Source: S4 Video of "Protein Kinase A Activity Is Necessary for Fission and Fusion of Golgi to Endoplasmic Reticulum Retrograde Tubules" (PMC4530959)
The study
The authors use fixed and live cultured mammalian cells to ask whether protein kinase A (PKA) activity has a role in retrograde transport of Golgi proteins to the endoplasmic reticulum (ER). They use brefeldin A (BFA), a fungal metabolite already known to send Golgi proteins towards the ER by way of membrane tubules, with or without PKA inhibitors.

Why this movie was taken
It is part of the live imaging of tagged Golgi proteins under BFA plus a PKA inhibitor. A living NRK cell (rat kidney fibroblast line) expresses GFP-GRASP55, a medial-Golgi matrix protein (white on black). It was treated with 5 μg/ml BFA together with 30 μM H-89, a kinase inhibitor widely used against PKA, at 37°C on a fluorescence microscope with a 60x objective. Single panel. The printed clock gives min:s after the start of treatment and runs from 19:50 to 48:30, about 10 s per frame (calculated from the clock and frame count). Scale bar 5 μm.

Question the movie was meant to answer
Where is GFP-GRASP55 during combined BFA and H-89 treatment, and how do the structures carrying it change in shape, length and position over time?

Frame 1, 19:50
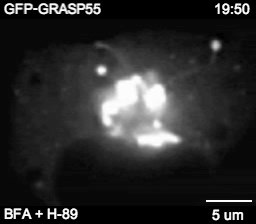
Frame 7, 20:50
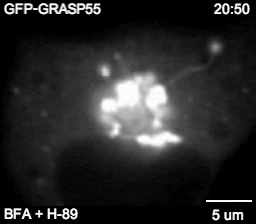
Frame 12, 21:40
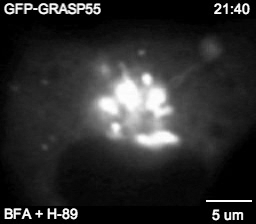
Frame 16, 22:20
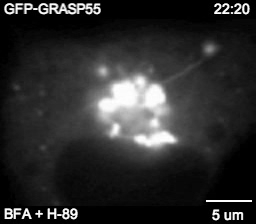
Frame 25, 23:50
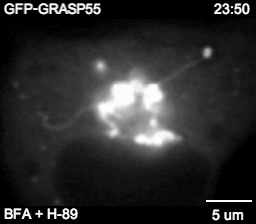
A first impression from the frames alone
A bulb-ended Golgi tubule stays attached for almost 29 minutes without visibly emptying. Seen: the body and its tubule can be followed, with gaps that track focus, from 19:50 to 48:30. The Golgi pieces stay bright and no ER network appears. Known: under BFA alone, contact between a Golgi tubule and the ER is normally followed by rapid membrane mixing. Inference: this may be an arrested intermediate, either a tip docked at the ER or an ER exit site without fusing, or a swollen tip held by motors on a tubule that cannot pinch off. The movie carries no ER or microtubule marker to separate these.

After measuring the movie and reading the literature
Swollen Golgi tubule tip persists under kinase inhibitor
In the one cell filmed with brefeldin A plus the kinase inhibitor H-89, one of two bright round bodies, the swollen tip of a Golgi tubule, lasted the whole 29-minute movie while its tubule shortened by about half, as the paper itself reports and marks with arrowheads.

What cannot be tested comes first. This single-colour movie of one cell has no ER, exit-site or microtubule marker, no bleaching and no washout. It cannot show membrane continuity, ER contact or the kinase responsible.

Brefeldin A normally makes the Golgi send out tubules that deliver its proteins towards the endoplasmic reticulum. Here H-89 was also present, and one tubule with a swollen tip stays to the end. The tip was fitted in 173 of 173 frames, and a tubule path to it beat controls in 166. In frames 110-112 and around 147-154 the tubule is barely or not visible, so attachment there is inferred. Tubule and tip seem to lie at different depths. A second round body in the same cell shows no tubule and fades into blur, so persistence is one of two bodies.

Three measurements go against the first description. The structure shortens from about 7.6 to 3.9 um, including a 2.4 um inward step between 25:40 and 27:20. Its signal falls by about 30%, mostly before frame 44, with a small significant decline still present when measured from frame 20; only after frame 44 is there no significant slope. The resting place is 0.25 or 0.75 um from a fork, depending on which average is used. Saturation and display scaling leave the cause of the early loss open.

Three of three inhibitor movies show a persistent tubule or tip, but only one shows a dilated tip clearly tied to the Golgi. Neither movie without inhibitor shows a steady attached bulb, although the brefeldin-only movie ends at 9:25, before this one begins. After H-89 withdrawal one tubule is cut and collapses.

The best reading is a Golgi tubule that has not been cut and has not transferred its contents. Fixed cells in the paper support swollen tips of Golgi membrane, some at exit sites. A tip held by motors remains possible, and a separate neighbouring organelle is less likely but not excluded. The missing ER network is weak evidence, since GRASP55 is expected at exit sites.

This is the source paper's own finding. Fig 6B is this movie, with arrowheads on this bulb, and the text cites the video and proposes blocked fusion at dilated tips. The other paper I opened, PMC4213061, concerns lipid enzymes and Golgi tubules, with no such bulb in the passages seen. Only measurements on a single bulb are added, so I score it low.

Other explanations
1. Tip held by motors or tension without ER contact (about 0.4; compatible with the main reading). For: inward step and side-tubule activity near the resting place. Against: little movement for the last 21 min, which does not exclude it.
2. Separate GRASP55-positive body lying beside a tubule (about 0.15). For: short stalk beside a fork, side tubules running past it, tubule unseen in 110-112 and nearly so in 147-154, and a second round body with no visible tubule. Against: it moves in as the tubule shortens and similar tips contain both GRASPs in fixed cells.
3. Slow or early emptying (open for frames 1-44). For: 30% fall and a significant slope from frame 20. Against: no significant slope after frame 44; display scaling not known.
4. Overexpression artefact (below 0.1): endogenous proteins give dilated tips.
5. Focus or scaling artefact as the whole story (below 0.05): explains dips and gaps, not a body fitted in every frame.
6. H-89 off-target effect: not excluded here; one PKI movie looks similar.

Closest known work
PMC4530959 (source; opened): same cell, same bulb, same proposal of blocked fission and fusion. What is left is only measurements on this one bulb. PMC4213061 (opened in passages): same subject of Golgi tubules, including under BFA, where 1-butanol gave more and larger tubular networks at 4 min in fixed cells; a lipid-enzyme manipulation, not a kinase inhibitor, and no persistent bulb in the passages seen. PMC4077589 (not opened; abstract opening): TMEM115 changes delay BFA-induced Golgi-to-ER transport. The source's ref 17, cited for BFA-alone behaviour, was looked for and not returned, so not read.

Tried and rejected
Radial-profile widths failed in many frames and were replaced by Gaussian fits. Large brightness dips coincide with blur and were not read as emptying. 'No ER network' was rejected as evidence of arrest. 'Attached in every frame' was rejected (7 frames fail). 'Without emptying' was narrowed to frames 44-173. The upper-left body was fitted but the fits were unreliable, so no signal claim is made. My first draft's 'comes to rest near a fork' was weakened after measuring 0.25 and 0.75 um for two fork positions.

